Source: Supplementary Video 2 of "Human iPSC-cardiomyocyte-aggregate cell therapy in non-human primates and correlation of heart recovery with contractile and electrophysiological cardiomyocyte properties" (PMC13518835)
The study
The authors differentiate human induced pluripotent stem cells into cardiomyocytes in stirred suspension culture, where the cells form free-floating aggregates. They characterise these aggregates in the dish and test them as an injected cell therapy in cynomolgus monkey hearts after infarction. Two reporter lines from the same parental line are used, "Amber" and "Ruby".

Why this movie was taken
It is part of the basic in vitro description of the aggregates before use. It shows "Ruby" aggregates sampled at check point 2 (differentiation day 18 to 34, the stage used for transplantation), by fluorescence microscopy. "Ruby" cells constitutively express the calcium sensor GCaMP6f (green, brighter when intracellular calcium rises) and a nuclear red reporter, RedStar; only green signal is visible in the frames supplied. Single panel; each rounded object is an aggregate of many cells. Scale bar (lower right) 200 µm. No clock is printed and the frame interval is not stated; about half of the frames in the file are duplicates.

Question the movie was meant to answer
What does the calcium signal do over time in individual aggregates, and how do aggregates compare with one another?

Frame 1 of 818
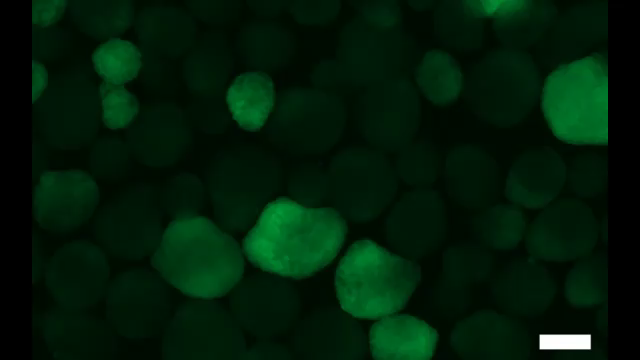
Each rounded body is an aggregate of many iPSC-derived cardiomyocytes, roughly 150 to 400 µm across. In such cells, spontaneous depolarisation opens L-type calcium channels, and the entering calcium triggers further release from the sarcoplasmic reticulum through ryanodine receptors. The resulting rise drives contraction, then SERCA and the sodium-calcium exchanger clear it. Gap junctions normally carry the action potential from cell to cell, so a well-coupled aggregate should flash as a unit, while aggregates without tissue contact should each keep their own rhythm. GCaMP6f reports these rises, and the movie tests whether the aggregates cycle, how regularly, and whether they do so together.

At this instant the population is split: about a dozen aggregates shine brightly, while most of their neighbours are dim. In the bright ones the signal spans the whole visible body, as expected if their cells share a calcium rise, although the large lobed aggregate is patchy, brighter along one side. Its lobes probably record the fusion of smaller aggregates. The dim aggregates may be between beats, quiescent, or simply weaker in GCaMP6f expression, and some lie out of focus. A single frame cannot separate calcium level from sensor amount; only changes within the same aggregate over time will.

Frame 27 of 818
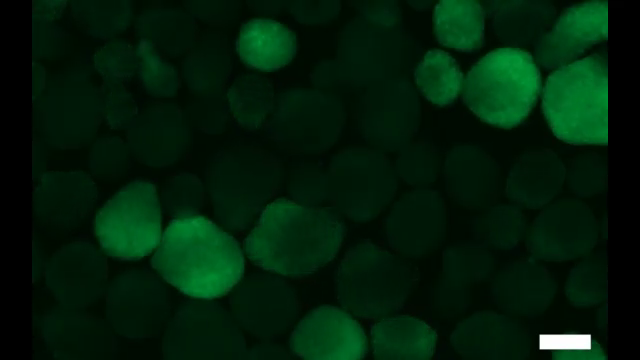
Individual aggregates are passing through calcium transients out of step with one another. At least six bodies that were dark light up at different moments: first the large round one between two brighter neighbours, later the one near the top, and last the ones at lower left and bottom. These at least were between beats in the first frame, neither permanently quiescent nor lacking GCaMP6f. Meanwhile the lobed aggregate holds high calcium for most of the interval before falling, while its neighbour clears sooner, presumably as SERCA and sodium-calcium exchange remove calcium.

Each signal rises or falls across the whole body with no obvious travelling front, consistent with strong internal coupling, though a fast wave could be missed. The lobed aggregate's brighter side stays brighter as it decays, so sensor amount or thickness may explain that patchiness better than separate beating. Some neighbours are bright together, but staggered onsets argue against one shared pacemaker; repeated cycles would test whether touching aggregates are linked.

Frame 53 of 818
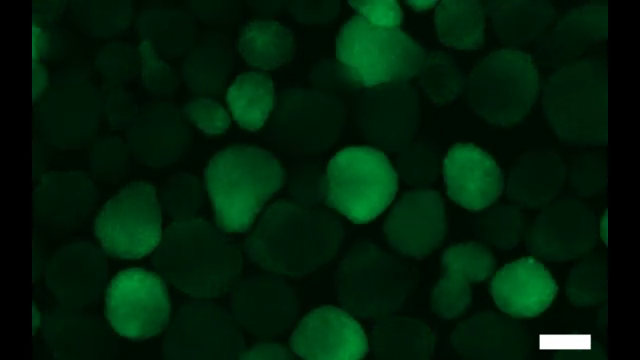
A second set of aggregates has entered its calcium rise while the earlier set recovers, as expected from many independent pacemakers at different phases. In the upper right group, the small aggregate and its neighbour at the edge fall first, and the large round one between them clears about 8 frames later. Much of that delay comes from phase, since the large one also rose a few frames after the other two; its transient lasts about 36 frames against 31 in the small one, so duration differs only modestly. The bottom aggregate stays high throughout.

Two central aggregates rise almost together, though the body between them stays dark. With no visible contact, chance coincidence is likelier than conduction. Near the top, a small aggregate lights about 4 frames before the large one touching it; that could be delayed coupling or chance, and only repeats would tell. Both lobes of the bilobed body rise together, suggesting electrical continuity across its neck.

The central aggregates brighten across their whole bodies in about 11 frames, sooner than the large round one fades (about 16), consistent with rapid calcium release followed by slower removal, although GCaMP6f kinetics also prolong the fall.

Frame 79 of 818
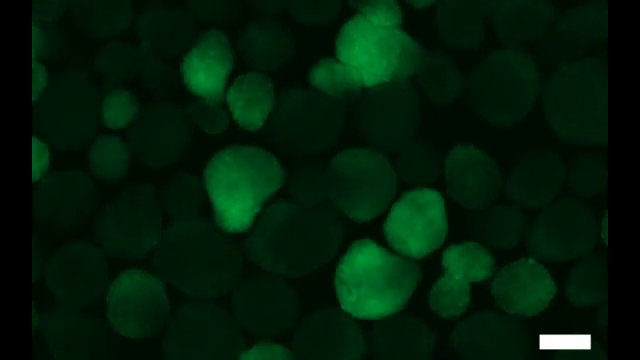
Aggregates are still firing in turn, and most of the difference in who stays bright reflects when each one fired. The pear-shaped aggregate holds a high signal throughout, while the large round one beside it and several others return towards baseline; but the round one had risen about 12 frames earlier, so it was further through its beat. Transients that have both risen and recovered so far last about 25 to 36 frames, a modest spread that probably reflects action potential duration and calcium removal in each body.

The large aggregate below centre goes from dark to near-maximum in roughly a third to half of the interval, then stays up. Its whole body rises, with one flank dimmer, and the bilobed aggregate remains high in both lobes, supporting coupling within each body.

Neighbours give weaker evidence of linkage. At upper left, a small aggregate recovers while the larger one next to it rises and stays high. Beside the large top aggregate, another small one fires only long after its neighbour has risen, too late for simple prompt conduction. Several large aggregates remain dim throughout; they may be resting between beats or quiescent.

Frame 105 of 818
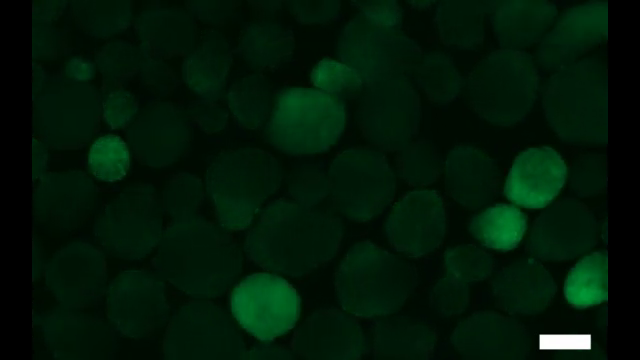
The aggregates that were active together have mostly cleared their calcium, while a different set begins its transients, so the population still cycles out of phase. The pear-shaped aggregate's recovery is informative: it was high for about 37 frames and the large one below centre for only about 27, yet both then fall towards baseline over a similar 15 or so frames. A longer high phase with a similar fall suggests a longer depolarisation and calcium entry more than weaker SERCA or exchanger removal, although saturated GCaMP6f could also flatten the peak. Its narrow end stays brighter as it fades.

On the right, two apparently touching aggregates rise within a frame or two of each other. That would fit coupling, but a nearby edge aggregate with no visible contact to them rises only a few frames later, so coincidence remains possible. Near the top, a large aggregate that had been dim fires only late, about 30 frames after the small one beside it, showing that it was resting rather than permanently quiescent.

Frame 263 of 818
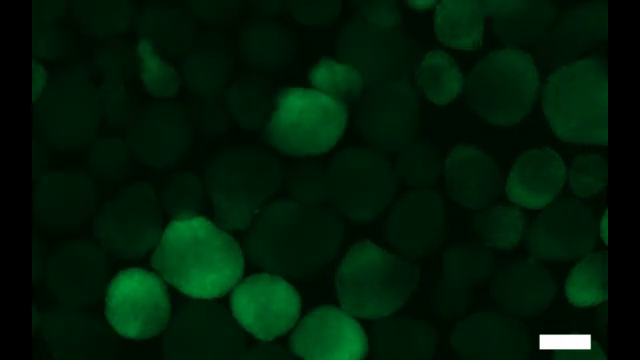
Individual aggregates now repeat their beats, at visibly different rates. The large aggregate below centre runs two separate transients, about 85 frames apart, recovering to a dim state between them, while the lobed aggregate beside it fires once and then stays at baseline. Their pacemaker cells probably depolarise at different rates, so relative timing drifts. The lobed body keeps its brighter flank and the pear-shaped one its brighter narrow end, so sensor amount or thickness remains the likelier cause.

Repetition also helps with coupling. On the right, the smaller of the two touching aggregates again rises just before the larger, by about 4 frames. Near the top, a large and a small neighbour now rise within about 3 frames of each other, whereas last time the small one led by about 30; so fixed conduction is unlikely there. Higher up, the large aggregate fires without the small one above it that had fired just before it earlier. Even the right pair is not decisive, because the separate edge aggregate again follows within some 10 frames, so similar rates could suffice. Almost the whole upper right group becomes active with that pair, but it had not done so earlier, which argues against one fixed pacemaker.

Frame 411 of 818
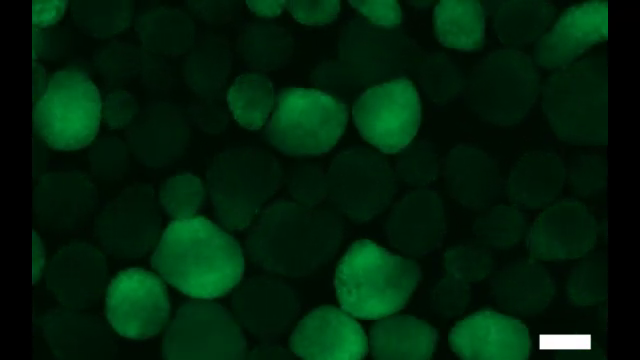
The aggregates keep cycling at their own rates, with no sign of converging on a common rhythm. The notched aggregate below centre completes one transient and starts another while the lobed one fires only once, as before, and the round aggregate near the bottom that was bright at the previous frame clears and then stays dark, so its pacemaking is slower than the notched one's. The pear-shaped aggregate again stays high for about 37 frames, as in its two earlier beats, while the lobed one again takes about 32; transient length, and so probably action potential duration, is a reproducible trait of each body.

Timing between neighbours is less reproducible. In the touching pair on the right, the larger body now fires first and the smaller only about 29 frames later, as its partner recovers, so their earlier near-coincidence was probably chance. The smaller one rises instead with the bilobed body and just before the large one on its other side. Near the top, the large aggregate fires while its small partner stays dark, again arguing against fixed conduction there. At upper left, a small aggregate fires alone, then again with its large neighbour; this fits independent rates or intermittent conduction.

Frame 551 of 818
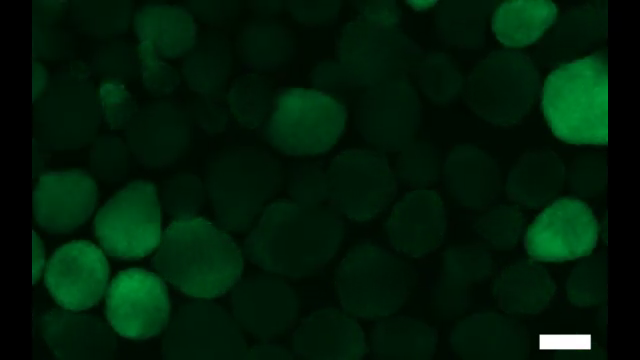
The aggregates keep their separate rhythms, and neighbours that fire together in one cycle part in the next. In the upper right group, the small body and the edge aggregate again clear calcium before the large round one between them, mainly because they also rose some 11 to 13 frames sooner. Each repeats its own transient length, about 30 frames in the small one and 35 in the other two, probably set by action potential duration or calcium handling. The edge aggregate then fires again while those two stay dark, which fits a faster pacemaker of its own.

On the right, the larger of the touching pair again rises first and the smaller about 26 frames later. The large body on the small one's other side, which had accompanied it last time, now rises only after it has finished, so neither contact gives prompt conduction. Near the top, the small body beside the large one now fires about 30 frames ahead of it, having earlier followed it, and the tiny one above completes its beat before the large one starts; delayed coupling is hard to sustain there. At lower left, neighbours light one after another, but the latest risers include one that had already fired alone, so drifting phases explain this better than a spreading wave.

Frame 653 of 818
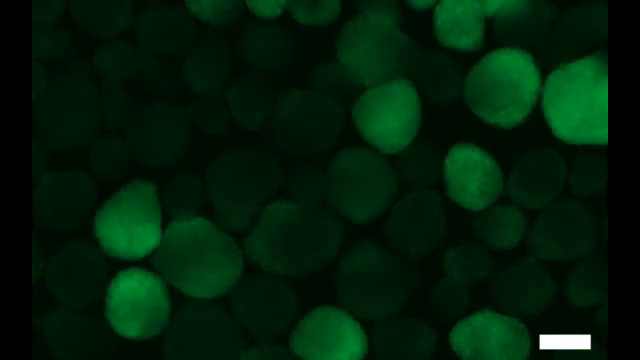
The aggregates still cycle independently, and the population's repeating pattern comes from each body returning to its own rhythm. The right-edge aggregate clears its calcium, rests, and is high again by the current frame. The large lower-left body does likewise, and again it is fading while the two neighbours on its left are bright. Two farther-left companions bright before are now dark, so similar periods explain this partial repeat better than group-wide coupling.

The pear-shaped body, the lobed one, the large one and then its left neighbours become active in succession. Each delay, some 14 to 32 frames, is a substantial fraction of a transient, too long for ordinary gap-junction conduction, so chance phase order is likelier.

Both lobes of the bilobed body rise and recover together, again supporting coupling inside one aggregate. Two adjacent bottom bodies stay high for about 36 to 38 frames, matching the pear-shaped one's 37, so its high phase lies at the long end of a common range.

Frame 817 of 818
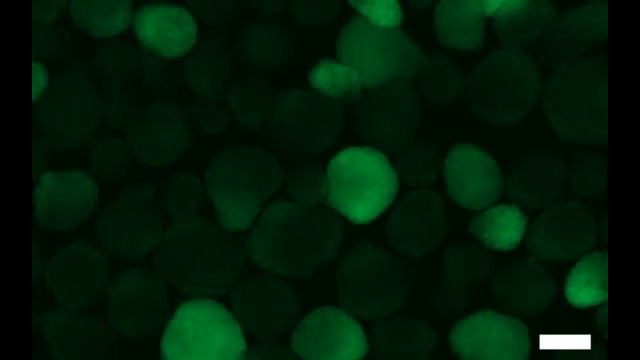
The aggregates are still beating on their own clocks, and this interval gives the clearest case against a shared pacemaker. The large lower-left body now rises first, then the lobed one, then the pear-shaped one, reversing the earlier order among the three. A fixed conduction path should keep its order; separate pacemakers with slightly different periods would drift through it. The round aggregate on their right fires again only as the pear-shaped one nears the end of its high phase, far too late for ordinary gap-junction spread.

The small body nestled against the lobed one rises about 4 frames after it and recovers alongside it, which would fit conduction across their contact. Its only earlier beat trailed the lobed one's by about 17 frames, however, and the lobed body has fired several times without it, so any link is at best intermittent.

The pear-shaped aggregate once more stays high for about 37 frames and the lobed one for about 32, so transient length holds steady while firing order does not. By the last frame, many aggregates have recovered while others are firing, so the population ends active but unsynchronised, with each body largely flashing as a unit.

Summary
Each aggregate works as a small beating tissue with its own pacemaker. Spontaneous depolarisation presumably triggers calcium entry and sarcoplasmic reticulum release, then pumps and exchangers clear the calcium. GCaMP6f shows the outcome: a whole-body rise over about 8 to 16 frames, a sustained high phase and a slower return to baseline. All 59 aggregates followed through the movie fire at least once, from 1 to 13 times. At any moment about a fifth are active (8 to 29%), no more clustered in time than independent bodies would be. No printed clock or frame interval allows conversion to beats per minute.

The large right-edge aggregate is already high at frame 1, then reaches half-maximum near frames 125, 222, 354, 448, 541, 644 and 738. Each transient lasts about 35 frames, and calcium rises within about one frame over most of its visible body, supporting tight internal coupling. Other aggregates keep different rates, so the firing order among neighbours drifts and even reverses. The population ends active but unsynchronised.

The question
The movie answers this well in relative terms. Within an aggregate, calcium cycles between low and high as a unit, and transient length is highly reproducible, varying by under half a frame on average from beat to beat. Between aggregates, transients range from about 24 to 38 frames (one body cut by the field edge reads 42), and mean beat intervals from about 60 to 380 frames. No neighbouring pair keeps a fixed delay, and near neighbours coincide hardly more often than distant ones (8% against 6% of onsets within 6 frames). The two halves of the bilobed body, by contrast, rise together in all three of its beats. The movie cannot give absolute rates, calcium concentrations or contraction force, and it cannot exclude occasional conduction between touching bodies.

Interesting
1. Beat intervals vary in steps while transient length does not. The right-edge aggregate waits 132 frames once, but 93 to 103 otherwise. Several others alternate between a short interval and one about 35 to 55 frames longer, and intervals pooled over all bodies cluster near multiples of about 50 frames. Uneven frame timing is not the cause, because the notched aggregate keeps 84 to 87 frames throughout. One guess is a hidden pacemaker whose impulse sometimes fails to capture the whole body. I am confident of the pattern, with low confidence in the cause. Timestamped voltage and calcium imaging, with If or sodium-calcium exchange block, would test it.

2. Touching aggregates seldom look coupled. Near the top, a small and a large body are bright together at frames 53 and 817, but the large one fires three times in between without any small-body beat, and the small one once alone. In other work, direct contact synchronises pairs of cardiomyocytes within dozens of minutes, and compression makes paired cardiac spheroids beat together at once (PMC8313529). Contacts here may simply be too recent or loose. Following pairs for hours, with pacing of one partner and gap-junction block, would test this.

3. Bodies that look dim in scattered frames are mostly slow. A large one at upper left fires fully near frames 115, 382 and 678, so it is neither quiescent nor poor in GCaMP6f. Among 35 well-outlined aggregates, larger ones have longer transients (rank correlation 0.64) and tend to beat more often (-0.41 with interval). Cell composition or maturity may vary with size. Confidence is moderate for duration and low for rate; size-sorted aggregates with voltage recording would test it.

